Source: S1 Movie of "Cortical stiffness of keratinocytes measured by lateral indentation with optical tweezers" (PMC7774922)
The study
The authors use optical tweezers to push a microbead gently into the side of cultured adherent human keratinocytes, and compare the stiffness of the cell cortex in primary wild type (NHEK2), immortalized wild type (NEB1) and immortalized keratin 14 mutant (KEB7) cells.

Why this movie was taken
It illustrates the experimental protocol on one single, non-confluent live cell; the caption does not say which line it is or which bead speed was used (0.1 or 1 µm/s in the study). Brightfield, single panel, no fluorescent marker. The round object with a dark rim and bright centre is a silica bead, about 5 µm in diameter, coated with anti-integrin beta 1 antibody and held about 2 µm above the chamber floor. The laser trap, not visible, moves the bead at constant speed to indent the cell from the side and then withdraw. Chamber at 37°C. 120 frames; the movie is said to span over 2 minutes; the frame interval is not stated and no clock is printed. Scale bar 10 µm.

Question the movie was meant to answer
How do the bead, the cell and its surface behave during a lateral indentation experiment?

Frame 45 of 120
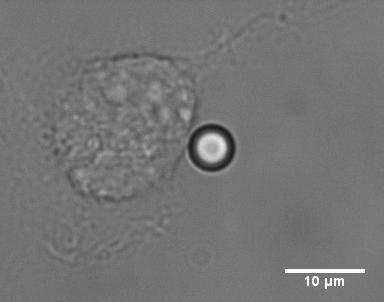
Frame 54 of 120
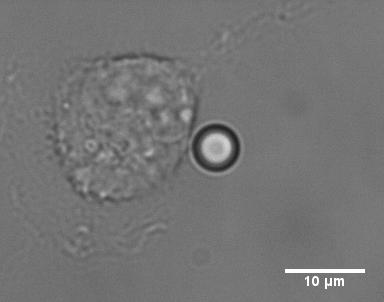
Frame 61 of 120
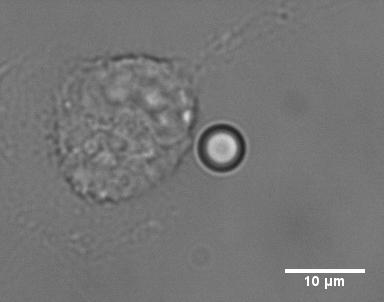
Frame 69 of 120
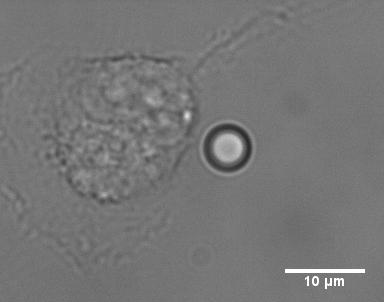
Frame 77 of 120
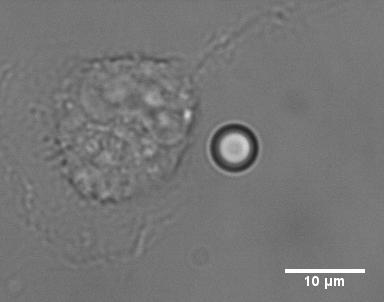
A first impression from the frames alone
The bead changes its optical appearance around the pull and never changes back, possibly reporting an axial force. Seen: before and during the push the bead's centre is bright white. From about frames 45-61 the centre becomes greyer and wider and the outer pale halo stronger, and this lasts to the end. Lateral position does not explain it: the bead sits at nearly the same place in frame 1 and around frames 62-65 but looks different. The cell's focus wanders in both directions over the movie, whereas the bead mostly changes once. Established: the bright-dark pattern of a bead depends on its height relative to the focal plane, and if trap and imaging share one objective, stage drift should blur the cell without moving the bead relative to focus. Inference: adhesion to a sloping wall may have shifted the bead up or down in the trap, and a remaining tether may hold it there. The lateral lag would then miss part of the force. A change in trap height, illumination or relative focus is also possible.

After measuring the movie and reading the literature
Bead image dims slowly; axial force not shown
In this one recording the trapped bead's image really does become greyer after the push, but the dimming does not relax when the bead lets go of the cell, and without a height calibration slow focus or trap drift remains at least as likely as a hidden up-or-down pull from the cell.

The question is whether a bead pressed sideways into a keratinocyte carries, in its own image, a sign of an upward or downward force that the lateral measurement misses. The tests that would decide it, a height calibration and a free bead on the same path, do not exist here. Everything below is one bead and one push-pull cycle.

Seen: the bead's bright ring falls from 218±2 to about 193 grey levels while the background stays at 118. At the same lateral position, frame 1 reads 218 and frame 67 reads 186. All four sides change, so the neighbouring cell is not merely shading one edge.

Its course differs from the description. The bead first brightens during the push, peaking at frame 34, in step with a small slide along the wall (r=0.92). It then dims steadily until about frame 68, partly recovers and dims again; its centre does not widen.

The strongest evidence against a simple adhesion pull is the release. The bead springs free by 1.3 pixels between frames 57 and 58, yet its image does not relax: the local step is -5 units, where full relaxation would need about +68 and the test would see 18. Nor does the offset fade with one over distance.

Drift is the leading alternative, with gaps. From about frame 65 bead and retraction fibre change appearance together (r=-0.86; p 0.001-0.041 in 8 of 8 overlapping windows; visible). But the link is not significant while the dimming itself happens (43-70, p=0.15), nor in any of the windows 1-25, 58-120, 60-120 and 63-120 (p 0.08-0.38), and the late relation fails to predict earlier frames. Before contact the substrate's image changes while the bead stays constant. So drift is favoured, not shown.

A tether is not excluded. The caption says one was pulled in this movie, and side views of two other, fixed cells show walls leaning inward, which would turn push and pull into opposite vertical forces. A tether rooted at a different height would lose its vertical pull slowly. Debris in the trap is also possible.

The other three movies have no trapped bead. The paper reports lateral force only and never discusses the bead's appearance. I put drift at about 50% and tether or adhesion force at 28%. The change is best treated as a probable instrumental effect.

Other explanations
1) Axial force from adhesion plus a remaining tether, about 28%. For: bead stable before contact, change follows contact; the S1 caption says a tether is extracted in this movie; S3 Fig side views show walls leaning inward in 2 of 2 typical cells (fixed and stained, not this cell), so push and pull would act on height in opposite senses; lag and appearance correlate in 48-62 (r=0.81), though two one-way ramps would too. Against: no relaxation at release; offset does not fade as 1/L from 0.9 to 6.6 um (rmse 72 vs 22 for a constant). A tether rooted several um above or below bead height would fade less, so not excluded.
2) Debris or membrane fragment in the trap, about 12%. For: authors say traps attract debris in long runs. Against: nothing visible, 4 of 4 sectors change alike.
3) Illumination, exposure or display scaling, about 2%: background constant.
4) AOD position dependence of trap height, about 2%: different appearance at the same x.
The remainder is unassigned. The separate push brightening (frames 25-40, one event) follows the bead's slide along the wall (r with y 0.92, but 0.29 with estimated lateral lag); axial push by a sloping wall or refraction through the cell, untested.

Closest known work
Nearest opened: PMC7774922 (source): same movie, lateral force, adhesion and tether; no axial readout. PMC8468094 (opened by keyword): red cells indented laterally against a trapped 4.5 um silica bead; force treated as horizontal only in the passages found. PMC3556026 (opened by keyword): trapped 4.5 um beads on cell adhesion sites; no axial displacement in the passages found. Not opened, search listing only: PMC5825067 (axial trap calibration), PMC7536396 (theory of off-axis displacement), PMC3411724 (xyz bead tracking in magnetic tweezers). That bead rings depend on height is established. Left as new: only an uncalibrated slow change in one bead, with no demonstrated cause.

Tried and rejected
Illumination change; one-sided overlap with cell; position dependence; 1/L tether decay. A first release test with a 17-frame line was weak (it gave x only 0.72±0.51, PC1 +8.4±5.4) and was replaced by the local test with a free-flight null, which does detect the x jump (0.55 vs 95% null 0.43). Block-wise map of shared focus: cell R2 0.35 vs null 0.29±0.07 in 70-120, and no better than null earlier, so it does not support drift across the whole cell. One fixed focus relation for the whole movie failed. Patch-shift registration jumped between false peaks and was not used. Absolute tether lag could not be measured: trap position not recorded, reversal frame uncertain, and a constant lag is absorbed by the fitted line. Nine literature searches showed no paper on axial bead shift in lateral cell indentation; limited to open titles and abstracts.

